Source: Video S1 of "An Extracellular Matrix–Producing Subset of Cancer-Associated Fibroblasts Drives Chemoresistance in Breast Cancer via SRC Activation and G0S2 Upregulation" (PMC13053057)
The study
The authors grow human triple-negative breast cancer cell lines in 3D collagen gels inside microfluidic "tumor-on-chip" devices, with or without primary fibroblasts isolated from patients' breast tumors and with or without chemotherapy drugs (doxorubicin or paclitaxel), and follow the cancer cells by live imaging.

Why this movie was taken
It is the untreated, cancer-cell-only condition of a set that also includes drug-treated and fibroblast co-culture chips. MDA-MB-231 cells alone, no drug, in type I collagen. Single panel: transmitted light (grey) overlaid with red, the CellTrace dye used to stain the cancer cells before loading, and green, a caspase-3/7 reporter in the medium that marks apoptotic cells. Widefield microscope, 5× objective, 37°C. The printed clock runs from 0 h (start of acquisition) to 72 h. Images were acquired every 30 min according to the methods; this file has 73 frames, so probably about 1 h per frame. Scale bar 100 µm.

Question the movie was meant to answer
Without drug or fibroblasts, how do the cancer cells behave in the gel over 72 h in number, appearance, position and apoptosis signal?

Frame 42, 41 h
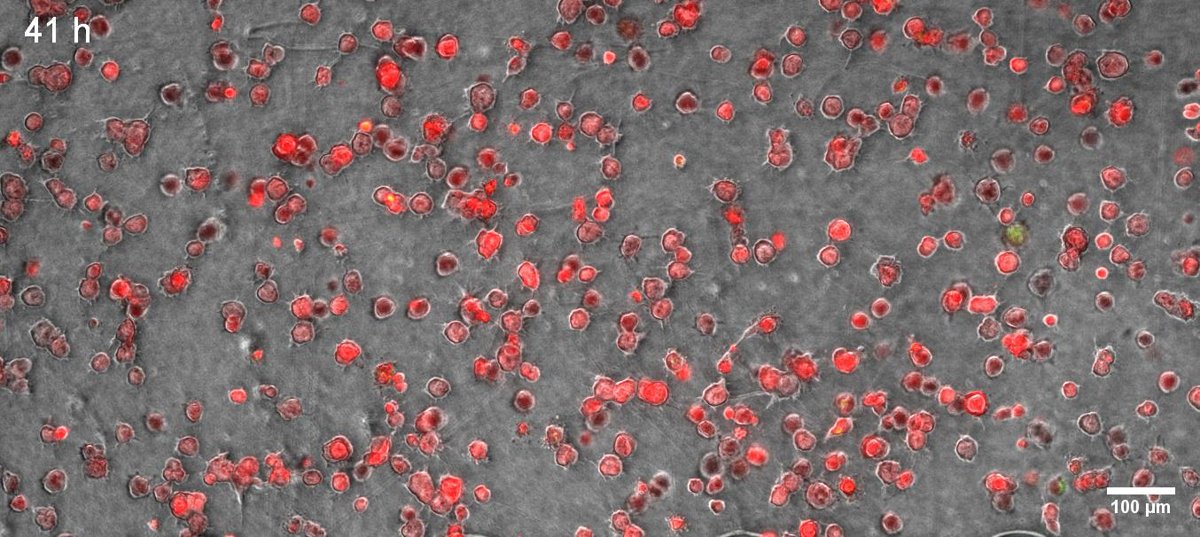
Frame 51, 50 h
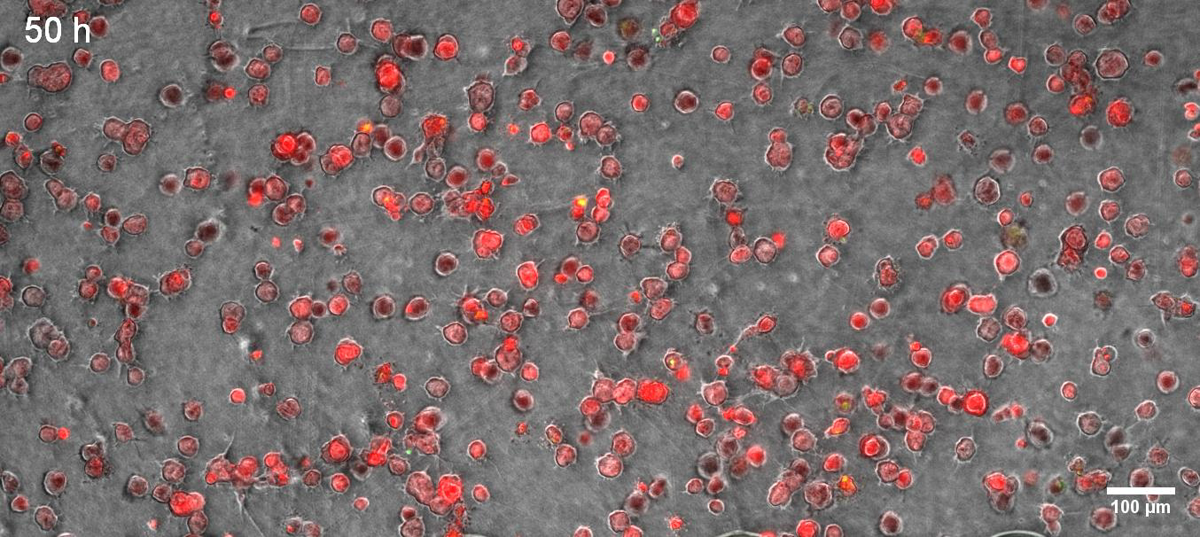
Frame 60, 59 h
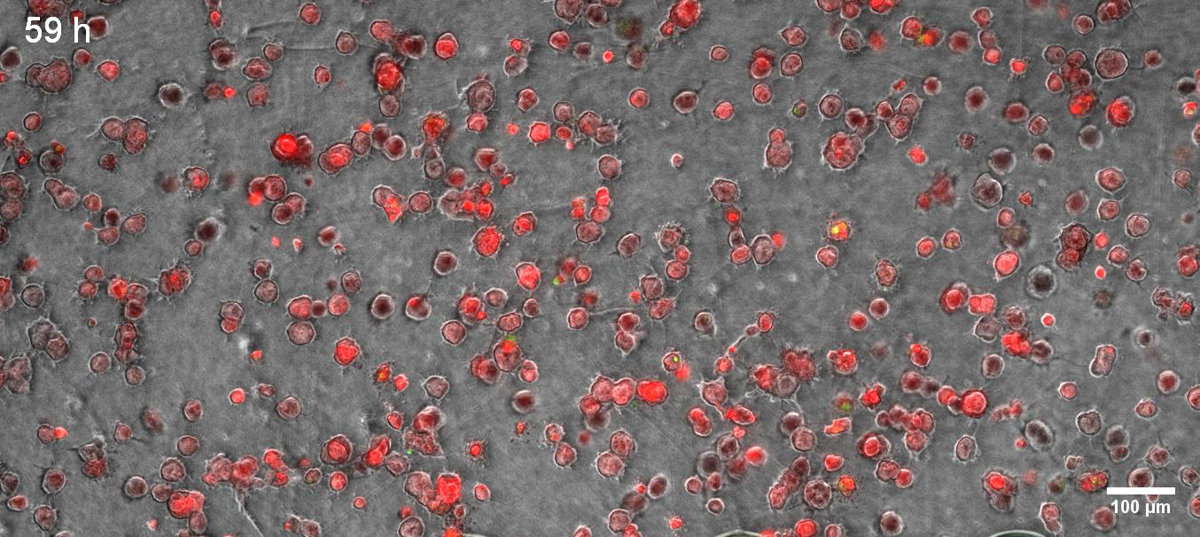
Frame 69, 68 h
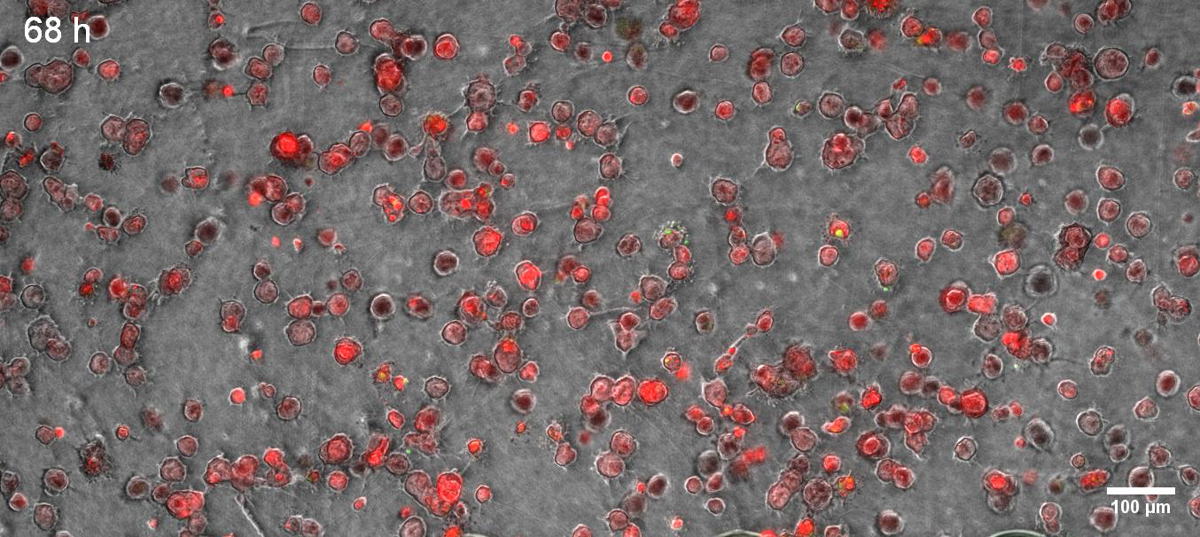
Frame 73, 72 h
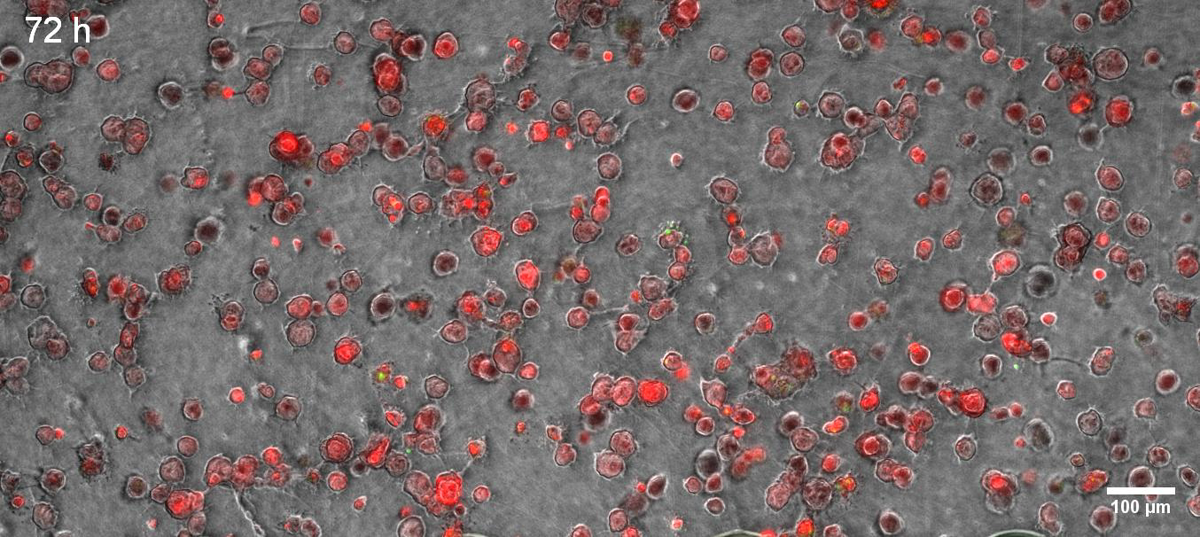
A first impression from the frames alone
CellTrace-bright cores inside dimmer shells: possible cell-in-cell structures. Frames: from about 37 h several bodies show a compact, strongly stained core with its own edge, partly or fully surrounded by a darker, weakly stained rim or crescent. The lower-centre and upper-right examples looked like adjoining or overlapping bodies early on; the centre-right cell had concentric outlines from the start. The notes do not explain this. Established: tumour cells can enter or engulf one another (entosis, cannibalism), and detached cells are prone to it. Inference: cell-in-cell formation would remove countable bodies, make large outlines and keep bright inner cells in one process, so it could explain part of the falling count and swelling. Vertical overlap in widefield is the main alternative.

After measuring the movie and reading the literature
Some tumour cells look nested inside others
In one untreated breast-cancer gel, about eight bodies look like a bright core inside a paler shell, but only one was clearly seen to go from a side-by-side pair to a nested shape, and this flat, low-resolution movie cannot tell a swallowed cell from two stacked cells.

The movie asks what MDA-MB-231 cells do when left alone in collagen. The first reader saw bright cores in pale shells and proposed that cells enter one another. The decisive test, optical sections with membrane and nuclear labels, cannot be run on this movie, so enclosure is proven in 0 of 8 bodies.

What is seen: about eight bodies, among 270-321 segmented objects, show a bright, sharply edged core with a paler shell or crescent at 72 h. They are not one class. Four (D, E, G, I) were already concentric or overlapped in the first frame, so nothing began at 37 h in them; red clipping hid early shells. C does not converge and H does not round up. Only A clearly converts: two lobes until about frame 15, a ringed core with a crescent by about frame 37, held to frame 73. Its core moves to the centre (offset 3.7 to 1.3 px) and its cropped outline rounds up (1.41 to 1.14-1.20), though its whole mask re-elongates to 1.27. B is a blurred possible second.

What is untested is the cause. This is a single-plane 5x view of a gel. Random scatter gives 3 to 8 pairs lined up within 5 px, the number seen. A touching pair turning toward the viewer would look like A. Red fall-off overlaps that of pale comparison cells, although the candidates are brighter and A, B and G show a second inner edge. I have no clean doublet control, because neighbour switching spoiled it.

An automated search for encircled cores rose from 1.2% to 13.2%, but its hits are mostly clumps, overlaps and dying cells, so it is not a rate. None of four other movies gave a confirmed case; two gave suggestive ones.

Nesting as an explanation for falling counts and swelling is not supported: eight bodies are too few, a coreless cell swells from 407 to 747 px, and the paper's manual untreated counts rise slightly.

The paper does not mention nested cells in the passages read or mark them in Fig. 2 or S2. Nearest known is entosis in adherent MCF7 and A431, 1.5-2% of cells. Only the setting would be new, and only if enclosure were proved.

Verdict: a real appearance, one good candidate, stacking more likely for most, mechanism open.

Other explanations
(a) True cell-in-cell in a few bodies: about 20% that at least one, most likely A, is genuine. For: paired start, convergence, round inner body, crescent, persistence. Against: no z, membrane or nuclear data; only 1 of 8 clearly converts and C does not; A's whole mask re-elongates to 1.27; no excess over chance. The core does not vanish within 36 h; in MCF7 9 of 13 inner cells were degraded and 4 exited, with a last stage over 24 h, so persistence is weak evidence either way. A's core dims late (173 to 128), but so does D's (168 to 118) and the field as a whole, so this is not evidence of digestion.
(b) One cell with central dye or refraction: about 10% for A and B, more for E and G, which look like single concentric bodies from the start. Most pale comparison cells show one edge.
(c) Division or a doublet merging, then unequal growth: not excluded; A is already two-lobed at frame 1.
(d) Engulfment of a dying cell: no green seen in A, B or D in sampled frames; caspase-negative death not excluded.
(e) Display: red clipped in 5.0% of pixels at frame 1 and 0.5% at frame 73, plus block-compressed colour, hides early shells and probably contributes to the apparent onset.
Nesting as cause of falling count and swelling: not supported. Eight candidates at most cannot account for 321 to 270 objects, a drop that also reflects merged masks, and a single coreless cell, (1112,63), swells from 407 to 747 px.

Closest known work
Nearest: PMC5624876 (opened, passages read): entosis in adherent A431 and MCF7, 1.5-2% of cells, round inner cell in a vacuole, crescent-shaped outer nucleus, with electron microscopy proof. Same: the look. Different: 2D, adhesive junctions, enclosure shown.
PMC5505699 (opened, passages read): mitosis-driven entosis, including MCF7 in 2D and 3D; paclitaxel promotes it. My search for MDA-MB-231 in it returned no passage.
PMC12523579 (opened, a check, none of my terms matched, so no text read; opening seen): SRC and podoplanin in entosis; relevant only because the source paper concerns SRC.
PMC10095369, PMC10418304 (not opened, listing only): entotic figures in breast tumours.
What would be new is only the setting, MDA-MB-231 alone in collagen on a chip, and only if enclosure were proved. Searches for that returned no matching report; they cover titles and abstracts of open papers.

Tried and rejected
Red core-to-rim ratio: the rim is set by a threshold relative to the core; uncorrupted comparison cells give about 2.0-2.45 against 2.0-2.7 in candidates, so it does not discriminate. Red-screen fraction: dominated by clumps and a falling threshold. Whole-mask doublet tracking: 44 elongated two-cell-sized objects at frame 1, but merging breaks many tracks, so no population rate. Two control doublets and one single cell in a check had neighbour switching (offsets 8-16 px) and are not used, so there is no clean side-by-side doublet control for A's convergence. The printed label in a check says dark core, but the code measured the bright red peak.

